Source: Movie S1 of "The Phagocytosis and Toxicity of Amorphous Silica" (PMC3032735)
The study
The authors add silica particles, crystalline or amorphous, to cultured macrophages and other cell lines, and use live imaging to study how the cells interact with the particles and what then happens to the cells.

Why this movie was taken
It follows the endo-lysosomes of living mouse alveolar macrophages (MH-S line, according to the text) around the addition of silica. The cells were preloaded for 90 minutes with 20 kD FITC-dextran, which they take up by endocytosis into endo-lysosomal vesicles, and then washed. FITC is dimmer in acidic compartments. Spherical amorphous silica was then added; the caption does not say whether the 3 µm or 1 µm size. Widefield DIC (grey, cell and particle outlines) and FITC images were acquired. The first and last frames seen are DIC only, so how the FITC images are arranged is unsure. The first frame has no particles; the last has many round ones. The methods give one image pair every 5–15 min for 3–6 h; the exact interval, clock and scale are not given.

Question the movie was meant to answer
Where is the preloaded dextran before and after silica is added, and does its distribution or brightness change?

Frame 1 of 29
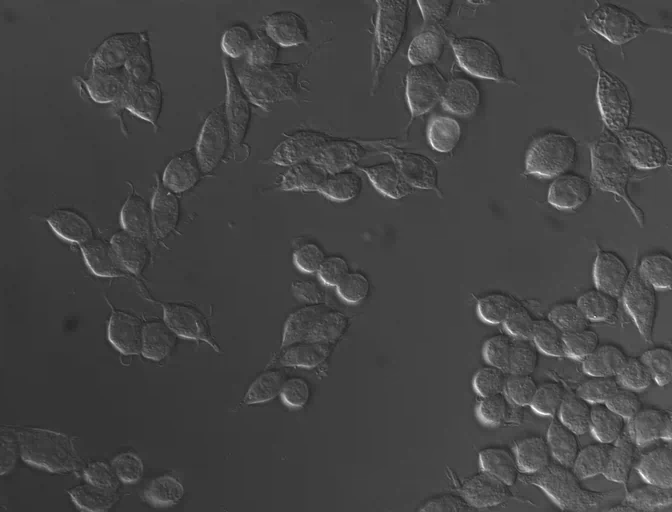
These MH-S alveolar macrophages are resting before the silica challenge: they are attached, intact and without particles. Some lie spread or spindle-shaped, anchored by thin processes and probably retraction fibres; others are rounded, alone or in chains and a crowded cluster, perhaps because they adhere loosely or are near division. Their smooth outlines lack obvious blebs or swelling, and several cells have a granular cytoplasm with small vacuole-like bodies, as expected of cells rich in endocytic vesicles.

Macrophages constantly sample their surroundings. Fluid-phase cargo such as dextran passes through endosomes to lysosomes, where proton pumps acidify the lumen and activate digestive enzymes. Larger particles are generally engulfed by actin-driven phagocytosis, often after scavenger receptors bind them, and the phagosome then fuses with these same endo-lysosomes.

The preloaded FITC-dextran marks that compartment, so it can test whether vesicles deliver their contents to silica phagosomes, which might show as rings around particles, or leak. Leakage into the near-neutral cytosol should turn puncta into diffuse signal and relieve the acid dimming; a loss of acidity alone would brighten puncta that stay in place. This frame is DIC only, so the dextran's starting position and brightness are not yet visible.

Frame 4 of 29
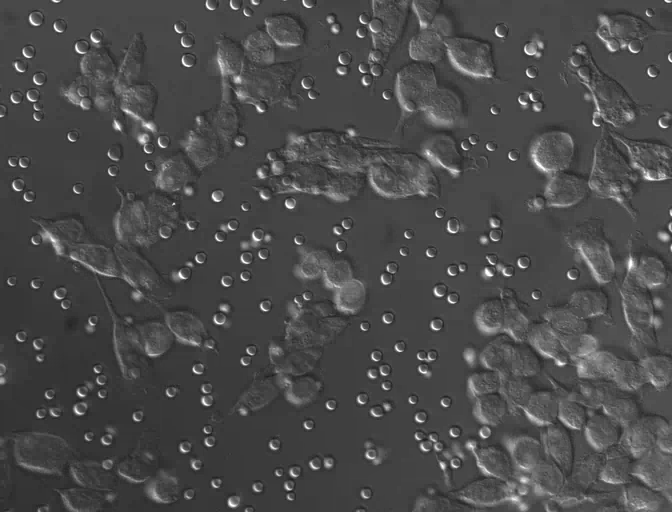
The macrophages have now met silica and are beginning to capture it. They barely change before the addition. The first spheres then appear and become much denser over the next image as more sediment onto the culture. At about a third of a cell's width, they fit the 3 µm preparation better than the 1 µm one.

Several cells become active by the later image. One beside the crowded cluster pulls away from its neighbour behind a broad, ruffled lamella, and the lower cell of a rounded pair pushes a ruffled protrusion against a sphere. Other spheres sit on cell bodies and processes. Local actin assembly, probably triggered by receptor binding, would drive such protrusions, although medium disturbance or ordinary migration could contribute.

DIC cannot separate bound spheres from engulfed ones here. Most cells remain intact without obvious blebbing or swelling, so there is no sign of early widespread death. Without FITC images, dextran delivery or leakage remains untested.

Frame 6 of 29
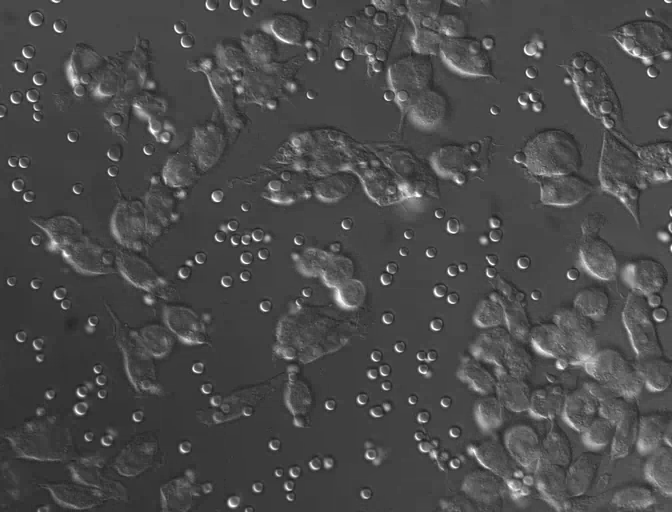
The macrophages are actively gathering silica: cells reach out to stationary spheres and draw them onto their bodies. Free spheres between cells mostly stay put, which argues against drifting medium as the main cause. The cell beside the central group first extends a ruffle past nearby spheres, then holds spheres along its front and side with a spiky lamella still ahead. The upper cell of the rounded pair spreads until its margin meets a sphere that has shifted by only about half its own diameter. Its lower partner flattens; the sphere at its tip had already blurred onto its edge one image earlier and is not distinct now, so it may have been engulfed or merely lifted out of focus.

Actin polymerisation probably drives the protrusions, with actomyosin pulling bound spheres inward. The elongated cell above this pair now has several spheres within its outline, consistent with phagosomes, though DIC cannot exclude spheres lying on top.

Most cells remain intact and motile, without widespread blebbing, so early loading is tolerated so far. Dextran transfer or leakage remains unseen.

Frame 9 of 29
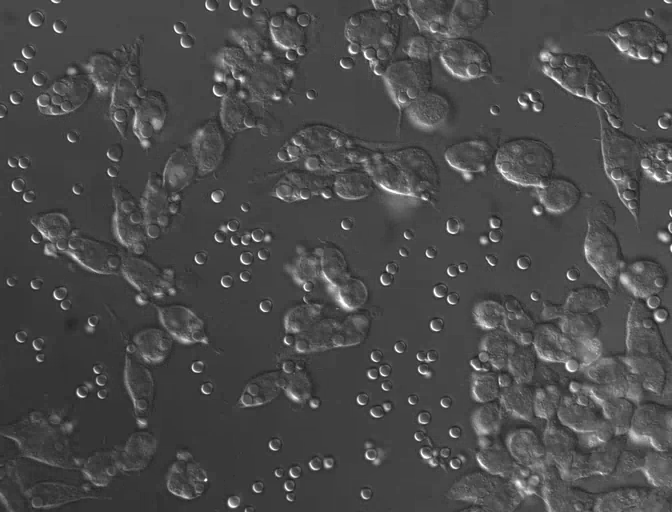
The macrophages now seem to be completing phagocytosis. The upper cell of the rounded pair ruffles and advances over the sphere at its margin, then withdraws its ruffles and regains a smooth outline with the sphere inside. The sphere is not hauled inward: it travels a little over its own diameter in the cell's direction of advance while the cell body moves about twice as far, so the cell crawls over its target and carries it along.

The broad central cell also retracts its lamella and compacts around several spheres. In the upper-left group, a cell ruffles among free spheres and becomes a smooth oval packed with them, leaving bare substrate where some had lain. Actin probably builds the enclosing membrane, then disassembles as phagosomes close.

Many spheres move with their cells and look fainter-edged, as expected if cytoplasm surrounds them. Both signs favour internalisation, without proving it. The lower partner, by contrast, rounds up with a sphere perched on its edge, bound but not evidently engulfed.

Loaded cells still extend and contract without widespread blebbing. Phagosome–lysosome fusion and dextran leakage remain untested.

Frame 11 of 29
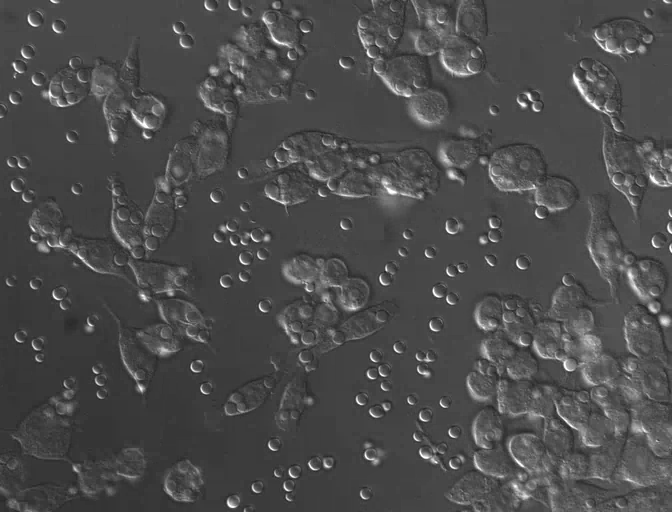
The macrophages keep feeding while carrying their silica, so a load of several spheres has not yet stopped them migrating or changing shape. A cell packed with spheres withdraws its extended end and contracts into an oval, carrying its cargo along. A spindle-shaped cell crawls out of the compact central group, and the pair below it separates and elongates. This probably reflects cycles of actin-driven extension and actomyosin contraction.

Uptake continues at the edge of the crowded cluster: one small sphere shifts toward a cell and leaves its open position, consistent with capture, while a neighbouring cell reaches a larger one. In the rounded pair, the upper cell ruffles briefly and smooths again with its sphere inside; the lower partner's sphere stays on its rim, suggesting that binding need not lead promptly to engulfment.

A cell beside this pair ruffles and then rounds up, perhaps loosening its adhesion; one such cell does not establish injury. Dextran transfer and leakage remain unseen.

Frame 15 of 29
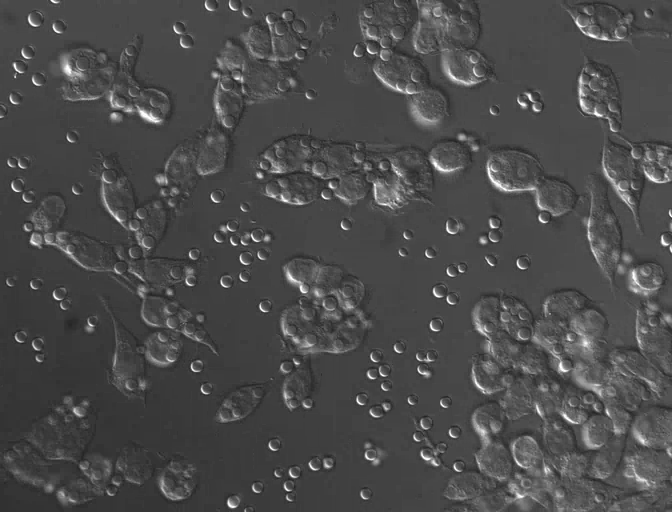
The macrophages go on capturing silica, migrating and remodelling their contacts while loaded, so particle load has still not immobilised them. At the crowded cluster's upper edge, the cell that had touched a larger sphere with its tip has it within its outline one image later, and the sphere then travels with the cell, consistent with rapid engulfment. A cell leaves the upper group along the neighbouring chain, first extending a narrow process and then moving its body into it, with spheres travelling inside its outline. The spindle-shaped cell that had left the compact central group shortens back into it, so that departure was temporary. At the end of the long row, a cell throws out a broad ruffled lamella. These cycles probably reflect actin-driven extension, changing adhesion and actomyosin contraction.

The cell that rounded up beside the smooth pair is now a compact, intact oval, which weakens injury as the explanation. One sphere still sits on the lower partner's rim, and most free spheres in open areas remain where they settled, so capture seems limited by cell contact.

Widespread blebbing or swelling is still absent. Without FITC images, silent lysosomal leakage cannot be excluded.

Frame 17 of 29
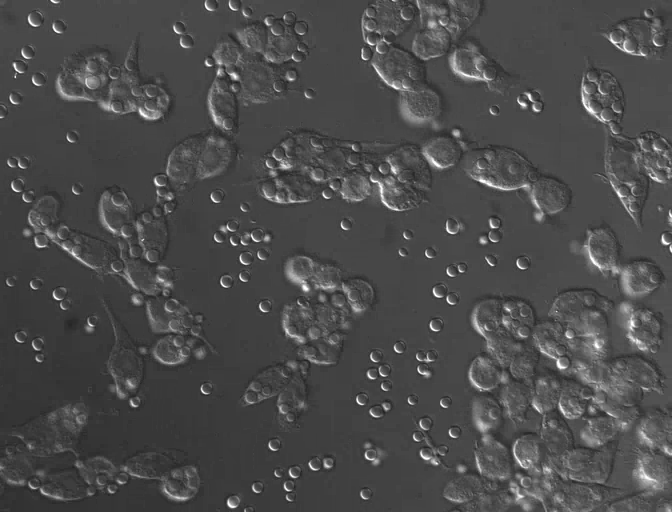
The macrophages keep reshaping and capturing silica, and most still look intact. The elongated cell beside the smooth pair withdraws its long upper process and gathers into a short body against a silica-carrying neighbour. This probably reflects rear detachment followed by actomyosin contraction. The lone spindle cell below the central group crawls up to its neighbour, carrying its spheres.

At the end of the long row, the broad ruffled lamella persists briefly and then draws in, leaving a compact, rounded lobe that keeps a fringed edge on its outer side. Spheres line its inner border rather than clearly filling it, so the withdrawal fits actin disassembly but does not show that an uptake event ended it. A free sphere near the rounded cell in the left-hand chain leaves its resting place as blurred spheres appear on that cell's edge, suggesting capture. The smooth pair's lower cell still holds its sphere outside, now out of focus, perhaps lifted off the substrate.

One loaded cell beside the crowded cluster rounds up with a knobbly margin. Ruffling, surface spheres or early blebbing could explain this, so injury is possible but unproven. Dextran remains unseen.

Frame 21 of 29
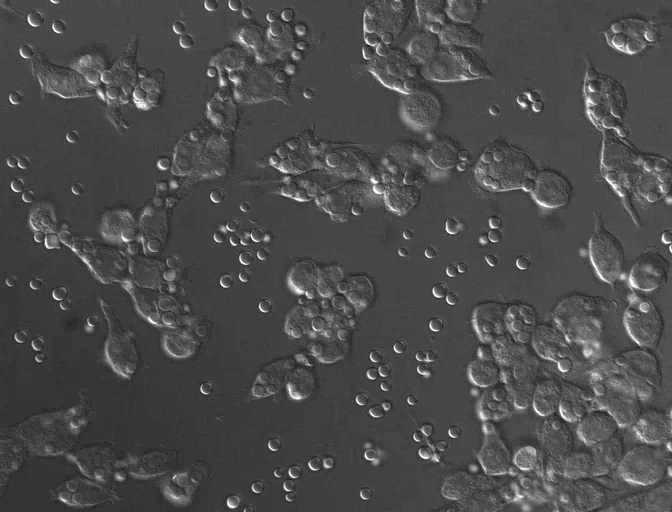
The macrophages are still remodelling reversibly under their silica load, and the possible injury case has recovered. The loaded cell beside the crowded cluster loses its knobbly margin and then elongates into a smooth oval, so ruffling or surface spheres explain it better than progressive blebbing death. Its fuzzy, spiky neighbour likewise smooths and stretches into a spindle, which probably reflects protrusions disassembling and adhesion being regained.

Other loaded cells respread. In the upper-left group, one extends outward over ground where two free spheres lay; both leave their open positions, consistent with capture. The long row loosens, with pointed tips and gaps opening between cells that carry their spheres with them. Actin protrusion and changing adhesion could drive both.

At the lower left, the chain's end cell, already round and full of spheres, is briefly overlapped by a spreading neighbour. It pushes a ruffled extension with spheres to one side and draws it partly back while the neighbour also shortens, so the two are coming apart. Both cells' protrusions are active, so this is contact remodelling more than a sign of injury. Outlines alone cannot show whether lysosomes are leaking, and dextran remains unseen.

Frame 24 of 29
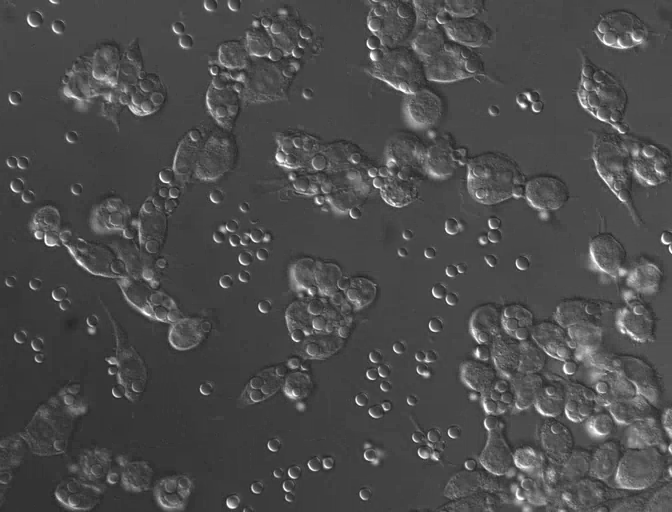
The macrophages capture spheres by reaching out and reeling back. In the upper-left group, the outstretched cell withdraws quickly into its neighbours as the free sphere by its tip leaves its place and a blurred body appears at the retracting end, consistent with a bound sphere being hauled in by actomyosin. The lone spindle cell below the left-hand chain crawls away on a thinning tail, with spheres now along its flank.

Several contacts shorten. The long row draws in its pointed tips and compacts, and the lower-left pair rounds up with fuzzy margins. Beside the crowded cluster, the smooth oval becomes spiky and compact and pulls away, while the neighbouring spindle rounds, re-extends a process and shortens again, so their recovery was temporary.

The end cell of the lower-left chain, now fully parted from its neighbour, turns knobbly and then looks smoother around its spheres. That change within a few images shows only that its surface is active; it neither establishes nor excludes early injury. The individual rounding might mean fading adhesion or mounting stress, but no lysis is evident, and dextran remains unseen.

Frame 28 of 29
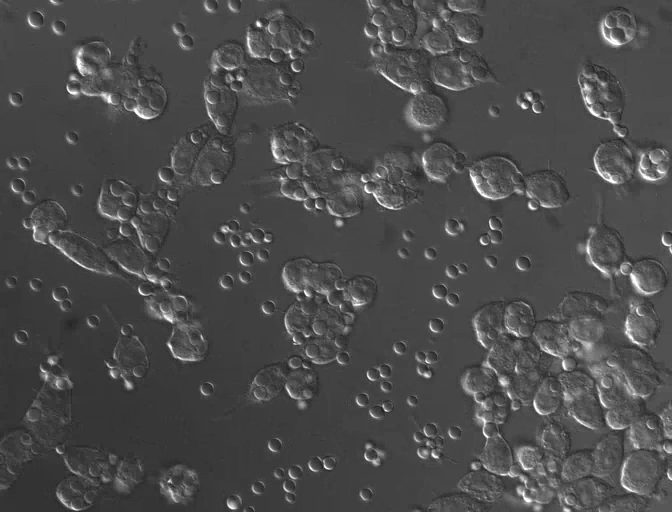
Several loaded macrophages release adhesions and round up, although the ground covered by cells and attached spheres stays about constant, so this is not a culture-wide retreat. Beside the upper-right spindle, the tailed cell keeps its long process until the last interval, then withdraws it and becomes a smooth oval, while its neighbour tightens into a ball around its spheres. Such an abrupt recoil suggests rear detachment under actomyosin tension. The oval above them turns knobbly, then smooth and round, and the lone spindle below the left-hand chain reels in most of its tail.

Capture continues. The large cell at the lower left narrows and stretches upward as two nearby free spheres leave their places, and spheres now cluster at its tip. By contrast, one sphere remains on the rim of the smooth pair's lower cell.

The parted lower-left cell becomes knobbly again and stays so through this interval; surface spheres, ruffling or blebbing could explain it. Rounding may reflect stress, but no lysis is visible. Dextran remains unseen, so lysosomal leakage is untested.

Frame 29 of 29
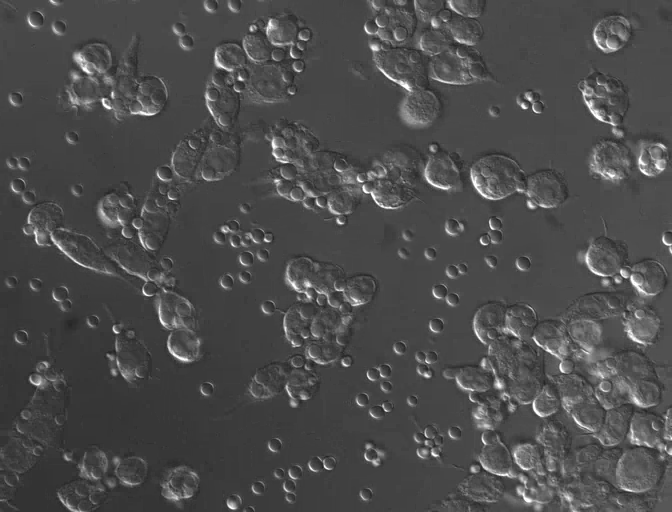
The macrophages end the movie still remodelling under their silica load, with some rounding up and others extending. Beside the crowded cluster, the spindle cell shortens its upper process, loses its lower tail and rounds, probably by releasing adhesions under actomyosin tension. Its smooth neighbour now shows a sphere within its outline, consistent with recent uptake, although refocusing could also reveal one. Two cells at the lower left become separate balls. Conversely, a cell at the cluster's upper edge spreads over its neighbours, another pushes out a blunt process, and the upper-left group lengthens its pointed extension, so adhesion is not failing everywhere.

Surface texture changes both ways within this one interval. The parted lower-left cell looks smoother around its spheres, while the upper-right cell that had just lost its tail turns from a smooth oval into a rough, knobbly ball. Ruffling, membrane folded up after retraction or blebbing could explain the latter, and the movie ends before its fate is seen. A sphere still rests on the smooth pair's lower cell.

I see no clear lysis. The DIC supports capture and probable phagocytosis, but without FITC images it cannot show whether dextran stayed in endo-lysosomes, reached phagosomes or leaked.

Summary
Macrophages sample fluid into endo-lysosomes and engulf particles by actin-driven phagocytosis; phagosomes then normally fuse with those lysosomes. No clock is shown, so frame numbers serve as times; the stated 3–6 h total would make the 28 intervals about 6–13 min each. Before silica (frame 1), the cells are intact, some spread and others rounded. First spheres appear in frame 3; by frame 4 many have settled and cells ruffle. Their size matches the 3 µm spheres of companion Movie S2. Through frames 4–9, cells crawl onto spheres, then smooth over with spheres inside their outlines, consistent with completed engulfment. From frames 11–21, loaded cells keep migrating and capturing; one sphere on a cell tip in frame 11 is within the outline in frame 12. From frames 24–29, individual cells shorten and round while others extend. Knobbly surfaces come and go. Of 86 free spheres followed from frame 6, 50 are still in place at the end, and most of the lost ones lay beside cells, so capture depends on contact. No clear lysis is seen within this window.

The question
The movie does not answer the question. All 29 frames are DIC, which shows refractive outlines but not FITC-dextran. Frame 1 therefore gives no starting dextran pattern, and later frames cannot show whether dextran stayed in puncta, ringed silica phagosomes, became diffuse or changed brightness. They support only the preceding step: spheres arrive in frame 3, and by frames 9–29 many lie within cell outlines and travel with the cells, consistent with phagocytosis. Intact outlines do not exclude leakage or loss of acidity. Nor do they mean silica is harmless: in Movie S2, loaded MH-S cells grow pale balloons from about 13 h, and its caption reports about 60% with propidium-iodide-stained nuclei at the end, later than this movie reaches. The matching FITC images are needed, ideally with a pH-insensitive dextran to separate leakage from pH change.

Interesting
1. Uptake is uneven. The smooth pair's lower cell carries a sphere on its rim (frames 9–29, out of focus for part of that time) while its upper partner gains several, and a round cell below the upper-central group shows none. Binding and engulfment may be separately limited, perhaps by receptor level; MARCO is the main silica-binding scavenger receptor of alveolar macrophages (PMC4099041). That cell stays round throughout, so mitosis is unlikely. Confidence: moderate; focus could hide spheres. Test: inside/outside particle labelling with receptor staining.

2. Free spheres gather on a thread left by a cell. A cell at the crowded cluster's edge has a thin process in frames 1–3; a thread lies among spheres there in frame 4 and is detached by frame 6. Spheres loosely grouped along it tighten into a rosette, their mean distance from the centre falling from about 1.3 to 0.8 sphere diameters (frames 9–29). A retraction fibre or cell fragment, sticky and perhaps still contractile, could do this. Confidence: high for gathering, moderate for a cell-derived thread, low for what pulls. Test: membrane and actin dyes, plus cell-free controls.

3. Individual cells round late (frames 24–29) without lysis, but the ground covered by cells and attached spheres shrinks earlier, by about a tenth from frame 7 to 20, then stays level. This argues for local contraction cycles more than a late general loss of adhesion. Confidence: moderate; attached spheres count in the area. Test: particle-free imaging controls, adhesion markers, and a membrane-impermeant death dye.

